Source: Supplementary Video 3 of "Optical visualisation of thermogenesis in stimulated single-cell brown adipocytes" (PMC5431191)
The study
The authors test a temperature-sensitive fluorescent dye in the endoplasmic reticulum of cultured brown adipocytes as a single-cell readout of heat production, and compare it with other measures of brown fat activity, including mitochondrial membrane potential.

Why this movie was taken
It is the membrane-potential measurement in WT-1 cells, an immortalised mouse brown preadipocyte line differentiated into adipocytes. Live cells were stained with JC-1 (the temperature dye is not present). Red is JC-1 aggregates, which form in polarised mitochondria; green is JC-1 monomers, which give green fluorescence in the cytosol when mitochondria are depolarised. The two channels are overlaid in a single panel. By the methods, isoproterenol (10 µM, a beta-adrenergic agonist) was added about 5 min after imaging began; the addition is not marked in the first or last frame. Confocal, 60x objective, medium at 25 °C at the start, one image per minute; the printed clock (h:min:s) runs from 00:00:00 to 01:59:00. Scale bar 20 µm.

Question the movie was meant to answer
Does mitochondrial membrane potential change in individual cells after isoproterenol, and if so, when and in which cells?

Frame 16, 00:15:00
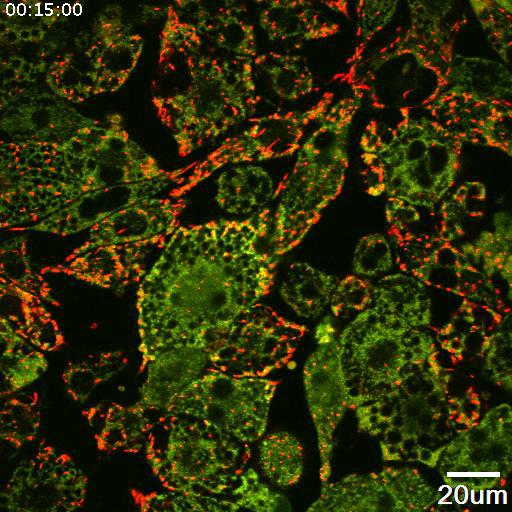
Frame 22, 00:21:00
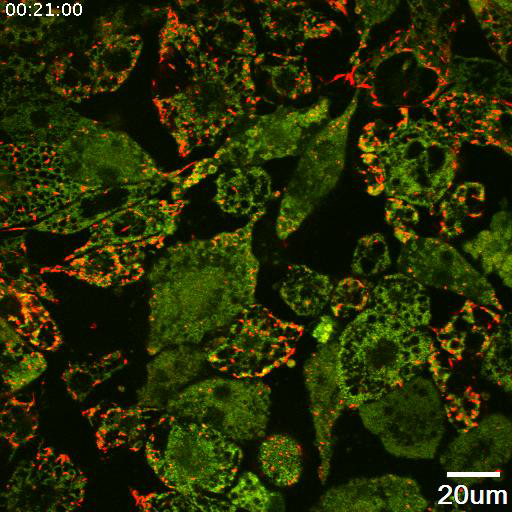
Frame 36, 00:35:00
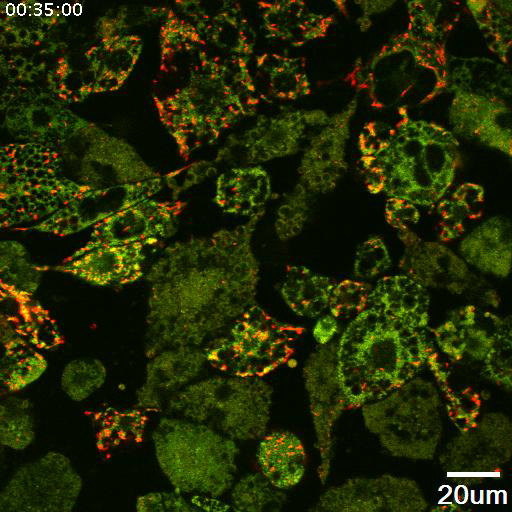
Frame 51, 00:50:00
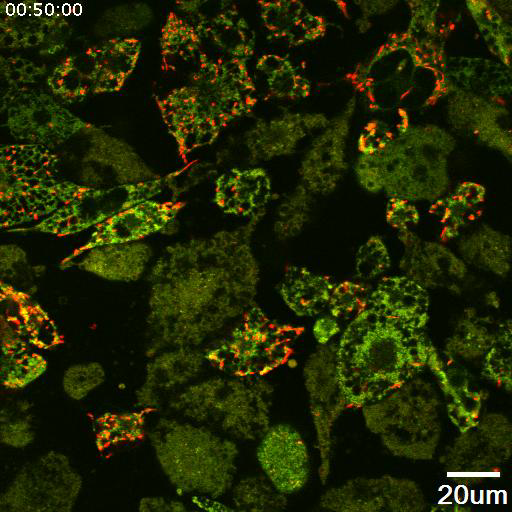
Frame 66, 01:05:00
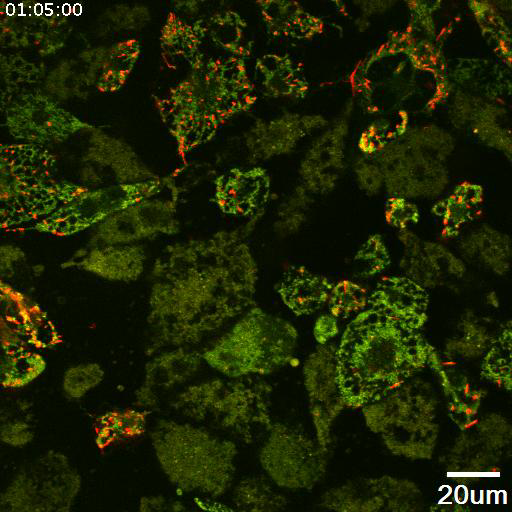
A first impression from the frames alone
Depolarisation inside large cells tends to run from the cell interior to the margin. Seen: the central adipocyte fills with monomer in its middle at 13-15 min while its rim keeps aggregates until about 17 min. The long cell keeps aggregate-monomer overlap in its thin tail after its body is diffuse. The polygonal cell keeps its last aggregates at the margin at 61 min. The left adipocyte fails in its middle first. The notes describe these cells singly; the shared direction is not stated. Inference: peripheral mitochondria may be a more resistant population, or a signal (fatty acid, calcium, ROS) may spread from the perinuclear region. Thicker cytoplasm and nuclear filling by released monomer could exaggerate the central signal.

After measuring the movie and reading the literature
Fat-cell edges often lose mitochondrial signal slightly later
In one movie of stimulated mouse brown fat cells, the edge lost its red mitochondrial-charge signal later than the middle in 11 of 13 cells (by at least a minute in 9), but the delay was not significant when edge and middle spots of equal starting signal were compared, and its cause is untested.

Brown adipocytes given isoproterenol lose mitochondrial potential one cell at a time. The first reader proposed that within large cells the loss runs from middle to margin. The decisive tests, JC-1 under FCCP filmed at cell resolution, z-stacks and faster imaging, cannot be run on these files. Matching spots on starting signal, which could be run, gave no significant delay: 8 of 12 cells, p 0.34.

By eye the claim looks right. In the central adipocyte the middle is diffuse green while a beaded rim is still yellow and red; the polygonal cell keeps its last aggregates at its margin. Monomer filling the thick nuclear region flatters this view.

Timing only aggregate spots above local background, the rim lost half its signal later than the core in 11 of 13 cells, median 1.6 min, and by at least a minute in 9. The measure recovers imposed lags of that size. It survives moved outlines, but at free margins drops to 9 of 12, p 0.08. Only four cells are individually resolved, three show no lag, one is reversed, and a first coarse timing gave 6 later, 3 tied, 3 earlier. The claim is therefore an average tendency in 13 cells of one dish.

The cause is open. The start of loss is not clearly ordered (9 of 13, p 0.22); the difference is mainly in finishing. The rim starts redder in 10 of 13 cells and is partly saturated, and cells thin and retract, so geometry and measurement could make the rim look late. But dye load alone explains it poorly: redder spots lose signal earlier, not later, in 8 of 13 cells, and depth keeps its sign in 11 of 13 after adjustment for brightness and colour. Both results count against my preferred account, which I put at about 45%. A resistant rim or spreading signal gets about 25%; an end-to-end spread about 20%, since in 6 of 13 cells position along x or y matters at least as much as depth.

Two human cells gave opposite orders. Video 4 is the same central cell.

The paper displays this cell in Supplementary Fig 10: images show the late rim, but its five regions are all peripheral and no order is stated. Hou 2017 already describes side-to-side depolarisation waves in such cells. Only the middle-to-margin direction would be new, and it is not established.

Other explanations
1. Real middle-to-edge order, by a resistant rim population or a spreading signal (about 25%). For: 11/13 rings, 11/13 adjusted depth terms, three matched cells at 1.1-2.5 min. Against: matched 8/12, p 0.34; only 4/13 individually resolved; one reversed; start of loss unordered; no human repeat. Fatty acid, calcium or ROS as messenger is untested.
2. End-to-end spread or wave across each cell (about 20%). For: Hou 2017; an x or y term is at least as large as the depth term in 6/13 cells (longL, botmid, upper, ring, spindleL, lowL37); the left long cell's tail is late. Against: depth term stays negative in 11/13 with x and y included; one frame per minute may be too slow to see such a wave.
3. Outline choice and chance in few cells (about 10%). For: unblinded outlines, coarse thirds gave 6 later, 3 tied, 3 earlier. Against: stable to 3 px outline shifts.

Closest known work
Nearest: PMC5518710 (Hou 2017; passages opened). Isoproterenol-stimulated brown adipocytes; TMRM loss during a pH and calcium wave crossing each cell from one side to the other. Same: cell kind, stimulus, depolarisation not simultaneous within a cell. Left as new: only a possible middle-to-margin direction, not established here.
PMC8301041 (passages opened): protein gradients from perinuclear to peripheral mitochondria in Vero cells; cites potential gradients along that axis. No adipocytes, stimulus or timing.
Abstract openings only: PMC9527904 (perinuclear mitochondria of failing heart cells depolarise more easily); PMC3983686 (adrenergic fission, fatty-acid-driven depolarisation in brown adipocytes); PMC2813265 (model of ROS-driven collapse across a mitochondrial network).

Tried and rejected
Drift and global bleaching as causes: shifts under 1 px; loss is cell by cell. Coarse thirds timing: no consistent order, and slow plateau tails distort it; replaced by baseline-to-plateau half-times, a choice made after seeing the first result. Saturation alone: lag stays in 10/12 without saturated pixels, values unstable. Diffuse monomer alone: rejected by local-background-subtracted spots. Dye load alone: weakened, since redder spots lose earlier in 8/13 cells. Simple linear sweep alone: depth term stays negative in 11/13.

